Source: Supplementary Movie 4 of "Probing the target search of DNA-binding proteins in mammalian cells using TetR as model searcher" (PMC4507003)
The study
The authors use the bacterial repressor TetR, which has no specific site in the human genome, as a model DNA-binding protein in living human osteosarcoma (U2OS) cells carrying an inserted array of tetO sites at one locus, and follow how it explores the nucleus.

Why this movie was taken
It shows examples of the individual trajectories used for the mobility analysis, recorded away from the tetO locus. Purified TetR labelled with the dye Atto647N was microinjected into nuclei at low concentration; bright spots are single labelled molecules, and red lines are their tracks. Wide-field imaging used 5 ms exposures at 197 frames per second, with about 25 nm localization accuracy and 160 nm camera pixels. The movie is a mosaic of cropped examples in two parts: A, labelled "Fast population", and B, labelled "Intermediate population" (left) and "Slow population" (right). These are the authors' mobility classes. Each crop has a scale bar of unstated length. The number at lower left is a counter without a printed unit. The exact U2OS line (probably 2-6-3) and whether any drug was present are not stated for this movie.

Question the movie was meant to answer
How do individual TetR molecules move in the nucleus, and how do their paths differ between examples?

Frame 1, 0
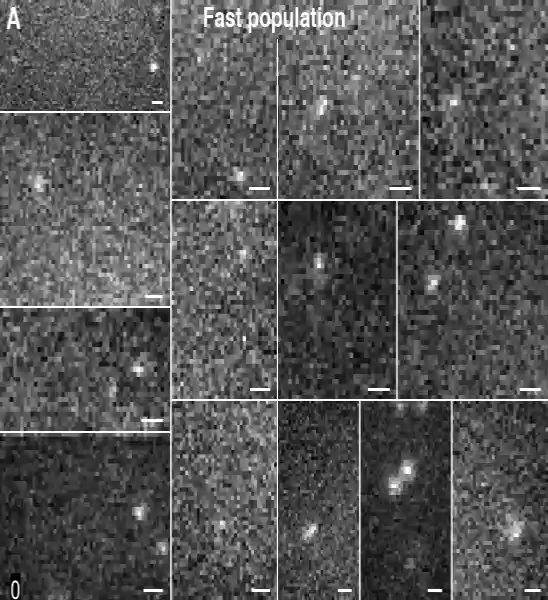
TetR is a bacterial repressor that works as a dimer, gripping the DNA major groove with a helix-turn-helix domain in each subunit. It binds tetO tightly, and more weakly and briefly contacts the backbone of almost any DNA. Human chromatin offers it vast amounts of such nonspecific DNA and, away from the inserted array, no specific target. A TetR molecule here should therefore alternate between diffusing through the nucleoplasm and short encounters with chromatin, the basic steps of any DNA-binding protein's search. Because TetR has no evolved partners in this nucleus, its paths should mainly report how nuclear crowding and nonspecific binding shape that search.

At clock 0 the injected TetR is sparse enough to be resolved molecule by molecule: most of these fast-class examples hold one or two Atto647N spots above the nuclear background, while the chromatin around them is unlabelled and unseen. Many spots are compact, although a protein diffusing at several µm²/s would move a few hundred nanometres, a pixel or more, during 5 ms. A few are elongated, perhaps from motion within the exposure or from two neighbouring molecules. No track has been drawn yet, so this frame gives positions only; free and DNA-bound TetR cannot yet be told apart.

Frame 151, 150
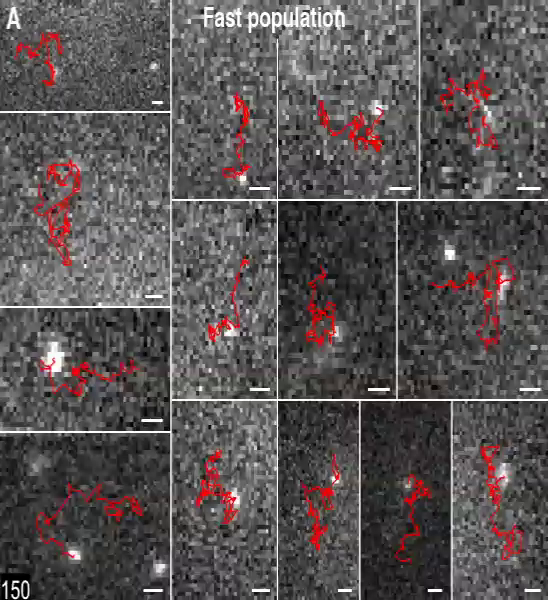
TetR is now exploring the nucleoplasm by an irregular, back-and-forth walk. The scale bars span about six 160 nm camera pixels, so they are close to 1 µm; allowing for a vertically stretched display, the tracks already reach about 2.4 to 5.4 µm across. Molecules reverse and recross their own paths with no shared direction, as expected for thermal diffusion rather than transport. If the counter counts camera frames, this took about 0.8 s.

Some paths alternate tight tangles with longer excursions. One molecule in the top row jitters locally, crosses about 2 µm, then jitters again. Brief nonspecific DNA contacts or chromatin crowding could cause this, but pure diffusion also makes such clusters, so the shapes alone do not prove binding.

Untracked neighbours show both extremes. The second spot in the top-left example stays within about 0.1 µm throughout, probably held on chromatin or another structure. Another, in the right-hand example of the middle row, wanders continuously over about 0.9 by 1.6 µm; its squared displacement grows roughly in proportion to time, so it is a mobile molecule. Four examples end at 64, 96, 124 and 146 and are then held last images, not arrest of TetR.

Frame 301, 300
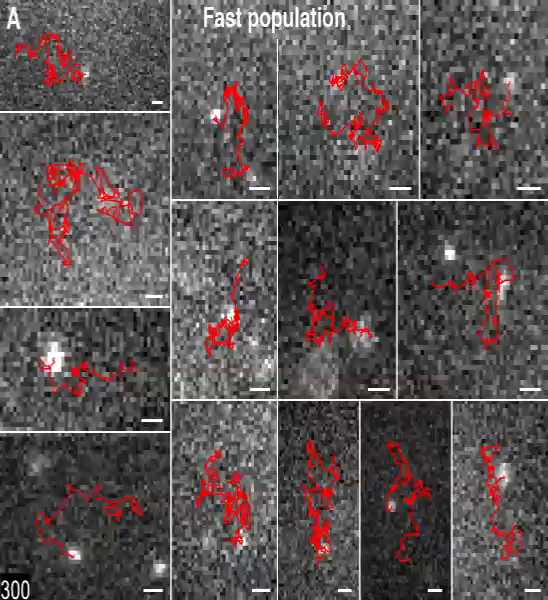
The TetR molecules still being followed combine redundant local exploration with moves into new territory, consistent with 3D diffusion and perhaps short nonspecific DNA contacts. In the top row, one stays within about 1 µm of the end of its first crossing until about 236, then leaves sideways; the spot near its starting point at 120-180 is another molecule, not a return. Another arcs away and jitters in a new region. The second molecule down the left side crosses to fresh ground between about 208 and 224 and loops there. One in the bottom row ranges back and forth, refilling an earlier tangle. These paths are projections, so crossings need not mean returning to the same chromatin.

The stationary neighbour in the top-left example vanishes in one step at about 214, after holding its place for roughly 1.1 s if counts are frames. So abrupt a loss suits bleaching or release better than slow defocus, and the time is only a lower limit on how long it was held. A broad disc beside another track is probably an out-of-focus emitter.

Ten of the fourteen examples are now held images, ending between 64 and 292. Their track lengths reflect observation time, not TetR arrest.

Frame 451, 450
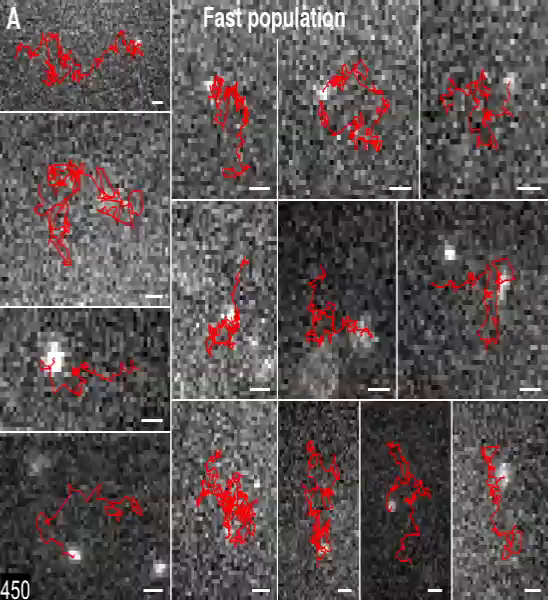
Only three TetR molecules are still being followed to clock 450, and they show how random motion can produce either new coverage or repeated searching. The top-left molecule leaves its old tangle, crosses about 4 µm of new nucleoplasm by 376, then stays within a small area. In the next example, the molecule that left sideways earlier climbs into fresh territory by 376 and has jittered there since. The lower molecule instead ranges over ground it has already covered, thickening its tangle with little outward spread.

This excursion-then-lingering pattern fits free diffusion interrupted by brief nonspecific DNA contacts or slowed by local crowding. However, the lingering molecules still visibly move, so they are not firmly anchored, and chance reversals could produce the same clusters.

A fourth molecule, in the ring-shaped example, drifts back toward an older part of its path by 314, after which its image is held. In projection, that near-closure does not show a return to the same site. All other examples are held images.

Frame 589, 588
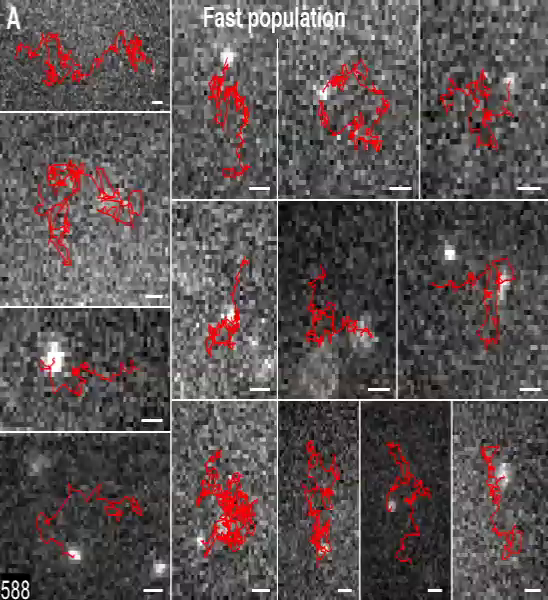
The last two TetR molecules under observation are searching mostly by re-covering local ground, with occasional steps outward. The top-left molecule keeps jittering within its newest cluster, thickening it, and extends less than 1 µm beyond it before its record ends at about 586. The lower one makes a new limb from the base of its tangle by about 490, then turns back and densely fills the adjacent area. Its continued movement argues against firm anchoring, and frequent brief nonspecific DNA contacts, crowding or random reversals could all produce this. A compact spot beside that limb from about 524 is a second molecule: it stays within about 0.3 µm while the tracked one moves elsewhere, so it may be held on chromatin.

The third molecule climbs beyond its cluster by 488; its image is then held, so it did not necessarily bind there.

If the counter counts frames, these survivors span about 3 s. In nuclear tracking generally, slower molecules remain in the shallow focal depth longer than fast ones (PMC4095940), so tracks this long probably favour TetR slowed by repeated contacts or molecules that happened to stay near the focal plane.

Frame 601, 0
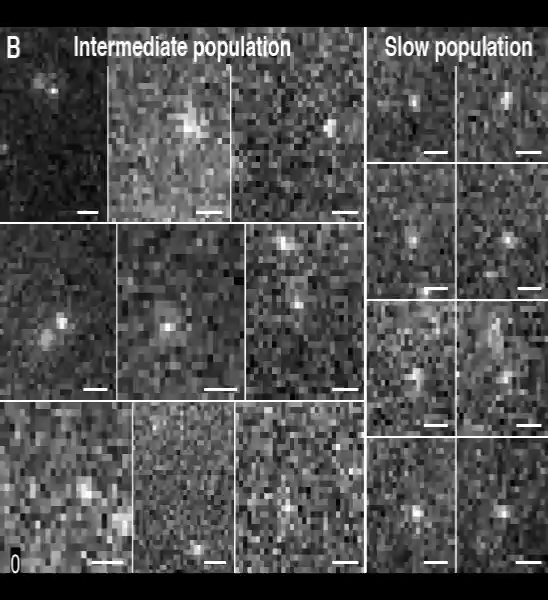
The comparison now turns to TetR sorted by the authors into intermediate and slow mobility classes. One of these molecules is not new: the bottom-centre intermediate example opens with the same recording as the second fast example in the top row, the one that left sideways, down to its background noise. That TetR is shown in both classes, so their boundary is not sharp in these examples. The restarted counter still does not show a fast molecule becoming slow.

The slower classes probably contain TetR that spends more of its time in contact with chromatin. An intermediate molecule might move by repeated brief nonspecific binding, or through a locally crowded region. A slow one might stay on DNA and share the small, constrained motion of the chromatin fibre. Trapping by other nuclear structures or partial protein aggregation could also slow it.

So far, only starting positions are visible. Most slow examples hold a compact Atto647N spot, but so did many fast ones, so a single 5 ms exposure cannot reveal binding. Some intermediate examples have a second spot or haze nearby, perhaps another molecule out of focus. The coming tracks must show whether these molecules are confined; with about 25 nm accuracy, even an anchored TetR should appear to jitter.

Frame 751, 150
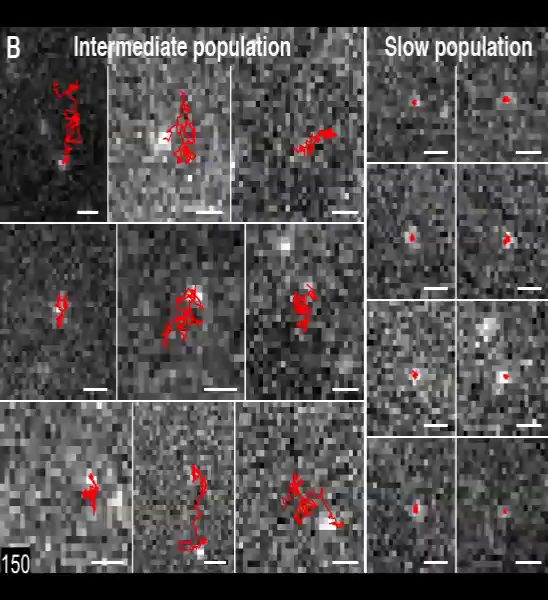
The slow TetR molecules behave as though held on something that barely moves, while the intermediate ones still search at very different rates. Every slow track stays within about 0.1 to 0.4 µm, a third of a scale bar or little more, for as long as it is followed: two of the eight end at 122 and 134, the others reach 150, about 0.8 s if counts are camera frames. Localization error plus the constrained motion of a chromatin fibre could explain that jitter, so DNA binding is likely, though trapping on another nuclear structure would look similar. Near one slow molecule, other emitters pass at about 120 and again at 142-154, so the nearby nucleoplasm remains passable.

Intermediate molecules probably alternate between short nonspecific contacts and release, or diffuse through crowded chromatin. Their tracks now measure from about 0.8 to 2.7 µm across. The top-right example stays compact until about 90, then spreads sideways. The top-left one works steadily into new ground. The bottom-centre one, the molecule also shown as fast, crosses about 2 µm by 100 and then jitters. Others thicken one tangle, so this class is varied, and chance reversals remain possible.

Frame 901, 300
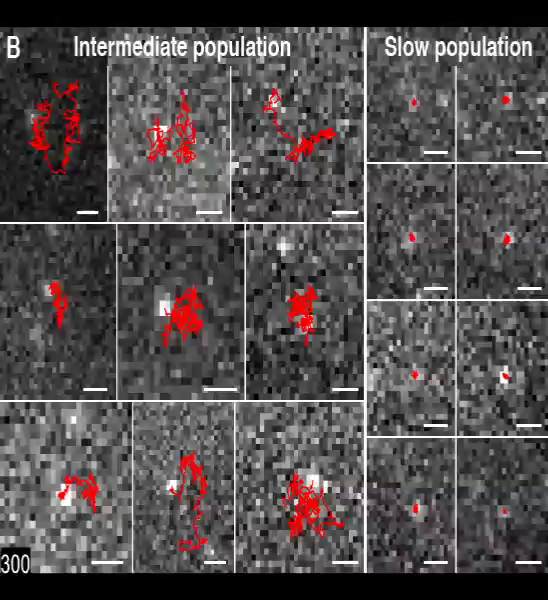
The intermediate TetR molecules now separate into local search and escape. The top-right molecule thickens its tangle until about 200, heads off by 224, and loops in a new area nearly two scale-bar lengths away until its record ends at 278. The bottom-left one leaves its cluster by about 170-200, then lingers at its new position. The top-left molecule turns across and builds a second tangle alongside the first. Repeated weak DNA contacts, broken by spells of freer diffusion, could produce these steps, though a random walk can look similar. The molecules in the middle row instead keep refilling nearly the same area, about 1 to 1.5 µm across, perhaps because crowding or frequent rebinding slows their escape.

Four slow molecules, in the upper half of their panel, remain within essentially their original patches of 0.2 to 0.4 µm, now for about 1.5 s if the counter counts frames. Continued jitter without spread strengthens the case for attachment to a constrained support, probably chromatin, but does not identify it. The lower four were also confined, but their records end between 122 and 184, under 1 s, and they are now held images. The emitter near one of them is last seen at about 154, shortly before that recording ends.

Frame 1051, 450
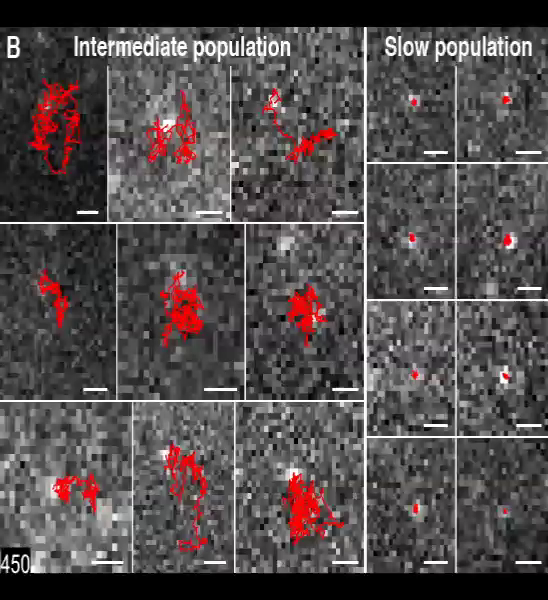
Intermediate TetR molecules are still leaving local areas in small steps and settling into new ones, as expected if weak contacts with chromatin slow them without holding them. In the top-left example, TetR reworks its left tangle until about 340, then climbs and reaches the top of the other limb by about 400, nearly closing its projected path. The bottom-centre molecule moves up by 376 and loops beside its earlier track, just as it did when shown as fast, while the bottom-left one keeps thickening its newer cluster. All three middle-row molecules now edge beyond their old areas by a few tenths of a micrometre, the right-hand one by about 324, so whatever slowed their escape is leaky rather than a closed boundary. Crowding or chance reversals could also explain these paths.

A second emitter appears beside the bottom-left molecule's older cluster at 424 and has shifted by 450, probably another mobile TetR.

Three of the upper slow molecules stay confined throughout, to about 2.3 s if counts are frames; the fourth did so until its record ended at 384. Four intermediate records also end, between 278 and 386, including the middle-centre and middle-right ones, and are now held images.

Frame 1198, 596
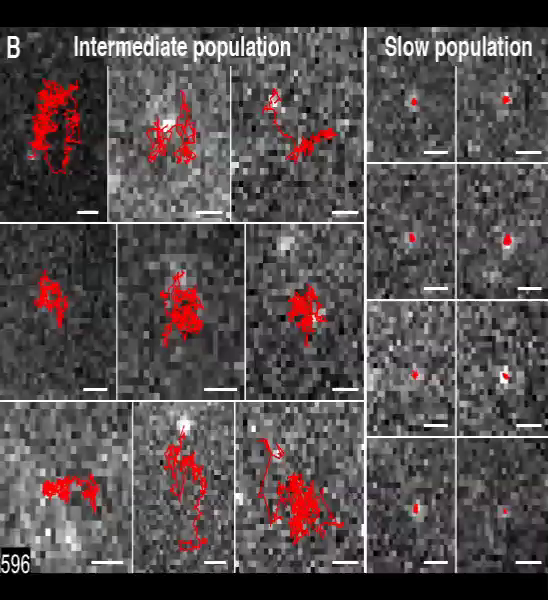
Intermediate TetR continues mainly to re-cover local ground, with small outward shifts. The top-left molecule densely refills its left side, the middle-left one spreads sideways by 524, and the bottom-left one creeps outward to about 1.8 µm across while other emitters pass nearby. The bottom-centre molecule climbs by 488 before its image is held.

The bottom-right molecule seems to escape most clearly, but only part of that is convincing. After refilling its dense tangle for roughly 500 counts, it edges out to the left by about 514-524, and the spot moves with the track. By 526 the track jumps about 1.1 µm, within two counts, to another emitter in an area where spots had already been seen, while a spot is still visible near the place it left. The final loops, ending at 566, therefore probably belong to a different TetR joined on by the tracker. Release from repeated nonspecific DNA contacts may explain the first step, not the long one.

One slow molecule still occupies its original patch at 596, about 3 s if counts are frames; others in the upper half did so until 384, 458 and 562. That persistence fits attachment to constrained chromatin, but neither DNA binding nor a residence time can be established from these tracks alone.

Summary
TetR has no specific site in human chromatin away from the inserted array, so it searches by diffusing through the nucleoplasm and probably by touching nonspecific DNA briefly. The scale bars span about six camera pixels, so they are close to 1 µm. By clock 150 (about 0.8 s if counts are camera frames), tracks in the fast class reached about 2.4 to 5.4 µm. Their walks were undirected and self-crossing, alternating tangles with excursions. Half of these examples had ended by 224; one lasted to 586 and one beyond.

Intermediate molecules mostly re-covered local ground, measuring about 0.8 to 2.7 µm across at 150, with some escapes: one moved to a new area between 200 and 276. The slow molecules jittered within 0.1 to 0.4 µm. Only one was followed to 596 (about 3 s); the others were confined until their records ended between 122 and 562. That fits attachment to constrained chromatin, though the chromatin was not labelled. One TetR appears in both the fast and the intermediate panels, from the same recording. No molecule was seen to change from fast to slow.

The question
The movie answers this partly. It clearly shows irregular, undirected TetR paths that differ greatly in spread. By clock 300, fast tracks range widely, intermediate tracks form tangles linked by excursions, and slow tracks stay nearly as points. The fast and intermediate examples overlap: one molecule is placed in both.

The movie does not show why they differ: DNA binding, crowding, trapping and chance could all contribute. The most dramatic late escape, in the bottom-right intermediate example, is probably the tracker switching to another molecule. The examples were selected by class, so they give no population fractions. Held images and short records prevent reliable residence times.

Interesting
First, one TetR was shown as both fast and intermediate. It crossed about 2 µm between counts 20 and 100, then stayed within about 1 µm until 236. A single molecule may alternate between freer diffusion and repeated DNA contacts, so an average over its whole track could fall near the class boundary; a layout slip is also possible. My confidence is high that it is the same recording and low about the cause. Sliding-window analysis against simulated walks, plus a DNA-binding-deficient TetR, would test it.

Second, the middle-row intermediate molecules refilled areas of about 1 to 1.5 µm, yet all three edged outward after 300. Chromatin domains might retain TetR leakily through crowding or frequent rebinding. In other work, the nuclear factor P-TEFb also oversampled its surroundings (PMC4095940). My confidence is moderate for the local re-covering and low for the cause. Tracking TetR and an inert protein of similar size with labelled chromatin, before and after decompaction, would separate these.

Third, an untracked neighbour in the top-left fast example stayed within about 0.1 µm for over 210 counts (about 1.1 s), then vanished in one step, while the tracked TetR nearby crossed several micrometres. Held and mobile TetR probably coexist in one nucleus. My confidence is high for the immobility and low for what ended it, since bleaching and release look alike. Repeating at several illumination intervals would separate them.

